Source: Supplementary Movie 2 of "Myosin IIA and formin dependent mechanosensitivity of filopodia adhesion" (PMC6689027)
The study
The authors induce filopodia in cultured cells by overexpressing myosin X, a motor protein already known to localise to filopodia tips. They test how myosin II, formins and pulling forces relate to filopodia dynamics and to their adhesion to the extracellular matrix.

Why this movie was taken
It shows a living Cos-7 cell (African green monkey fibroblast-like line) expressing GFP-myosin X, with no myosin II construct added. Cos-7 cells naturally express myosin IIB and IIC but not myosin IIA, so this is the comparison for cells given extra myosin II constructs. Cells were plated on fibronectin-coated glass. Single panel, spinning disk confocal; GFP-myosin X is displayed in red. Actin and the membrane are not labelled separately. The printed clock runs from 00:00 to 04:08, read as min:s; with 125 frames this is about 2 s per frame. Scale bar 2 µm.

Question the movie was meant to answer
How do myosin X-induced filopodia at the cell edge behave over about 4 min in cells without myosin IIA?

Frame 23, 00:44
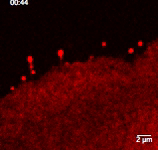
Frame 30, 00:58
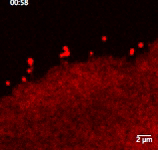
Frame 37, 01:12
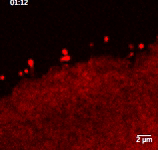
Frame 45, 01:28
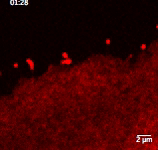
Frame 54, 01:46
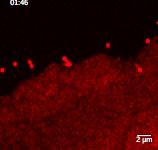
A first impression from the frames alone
Filopodia fan apart in the first half, then converge on the mid-edge from both sides. Seen: up to about 01:40 the left-side tips move away from the mid-edge and the inner far tip drifts the other way, so the array opens. From about 01:44, and strongly after 02:42, left tips travel back toward the mid-edge. Far-flank and far-notch tips travel toward it from the opposite side, and the tip beside the bulge also heads that way. The notes describe single sweeps as independent pivoting, but their directions look coordinated and reverse together. Opposite directions exclude stage drift. Established: in other cells filopodia can move laterally along the edge, and myosin X has been proposed to help converge actin filaments at the periphery. Inference: a lateral actin flow or edge tension in the margin may change direction over minutes. Partly trivial alternative: growth and shortening normal to a curved edge would give some splay and return. Few tips and one cell, and the left streak already moves mid-edge-ward before the switch.

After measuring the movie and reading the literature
Filopodia tips drift apart, then partly back
In one cell, the tips of its finger-like protrusions mostly slid outward along the cell edge for about 100 seconds and mostly inward in the last 90; near neighbours tended to share a direction, but speeds were unequal and the two sides did not turn at the same time.

Three tests that the proposed cause needs could not be run: the tilt of the shafts, which are too dim; actin flow, which is not labelled; and a second cell of the same kind. The cause of the motion is therefore untested, and everything below concerns one cell.

Myosin X gathers at filopodia tips, so each dot reports one filopodium or a tight cluster. The first reader saw the tips open like a fan and then close. That is partly right. In frames 1-50, 8 of 16 tips moved away from mid-edge and 1 toward it. In frames 82-125, 10 of 14 moved toward it and 2 away. The pattern exceeds chance when the midpoint and switch time are freely scanned. Without tips that touch the image border, the mean survives (p 0.025) but the count of directions does not (p 0.18). The late phase leans on a few fast tips, and the left tips advance only about 3 µm before slowing or stalling. The interior did not drift. Five tips slid 2.1-3.8 µm along the edge at nearly constant height, so changing length alone does not explain them.

The tips do not reverse together. A left tip turned near 1:40, while a right tip went outward until about 2:00 and strong inward travel on the right began only after about 2:28. Just 3 of 28 tracks show both directions; the rest is tips vanishing and arriving. Speeds are unequal: 20 of 55 pairs within 3 µm differ by over 25 nm/s.

One result speaks against full independence. Among those 55 pairs, 37 share direction (p 0.003), and only 2 clearly oppose. The pairs reuse few tips, but a local influence such as edge shape is plausible. Only one pair changed order along the edge, at different heights, so passing tips cannot exclude a common flow.

Published work fits. Myosin X-dependent bundles in fibroblasts drift sideways at a speed set by retrograde flow and their own tilt, and cross and fuse. Lateral filopodia change direction and merge in melanoma cells, and myosin X spots move laterally before filopodia form. What remains new is the population sign change in this cell.

The source paper uses the movie for short lifetime and poor adhesion. Figs 1, 2 and 5 and the passages read do not report sideways motion. Two sister movies with myosin II constructs showed no significant reversal, but they are not replicates. I rate this as known lateral drift with a local directional bias; a single reversing flow is unlikely but not excluded.

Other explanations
1. A reversing lateral flow or margin tension shared by both flanks: about 15%. For: opposed flanks, scanned test, local direction sharing. Against: staggered turns and unequal speeds; unequal tilt could still give unequal speeds, so it is not excluded.
2. Edge geometry sets tilt (splay on the advancing bulge, gathering toward the right-hand notch): about 35%, as a contributor that can coexist with the best explanation. For: edge at x=65 rose from y 67 to 56 early, 12 of 12 late movers head toward x=115 near the notch, local direction sharing. Against: chosen after seeing the data; shafts too dim to measure tilt.
3. Growth and shortening along fixed shafts alone: about 5%. Against: 5 tracks with long sideways travel at nearly constant height.
4. Pairwise attraction or zipping: about 10% as a contributor. Neighbour approach not beyond chance (0.6-2.5 µm, 16 approaching and 8 separating of 32, p 0.34).
5. Drift or border sampling alone: about 5%. Drift excluded. A steady-state simulation gave mean about 0, but its density and speeds were poorly matched.

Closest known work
Nearest: PMC7296148 (Lange 2020; opened). Lateral drift, crossing and fusion of bundles in patterned fibroblasts; no laterally moving bundles after myosin X knockdown; speed set by retrograde flow and tilt (mean 0.16 µm/s, 0.12 with blebbistatin). Same: lateral motion. Differs: no population splay-then-gather in the passages read.
PMC2910478 (opened): lateral filopodia with rapid direction changes, collision and fusion; direction linked to cell turning. B16F1 cells.
PMC5651867 (opened): myosin X puncta move laterally and cluster before filopodia form; initiation stage only.
PMC8960877 (abstract only): filopodia rotate by actin twist.
Left as new: only the population sign change in this one cell.

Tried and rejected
Stage drift and repeated frames. Length change along fixed shafts. Shaft tilt from averages: too dim. Border-entry simulation: poorly matched. Pairwise attraction: not beyond chance. Reversal in Movies 4 and 5: not significant, 5 s sampling, some spots inside the cell in Movie 4, no positive control. My first draft called the tips independent and gave 0.3-0.6 µm for the passing pair; that was along-edge separation, and the 2D test corrected it and showed local direction sharing. Searches for coordinated lateral reversal found none.

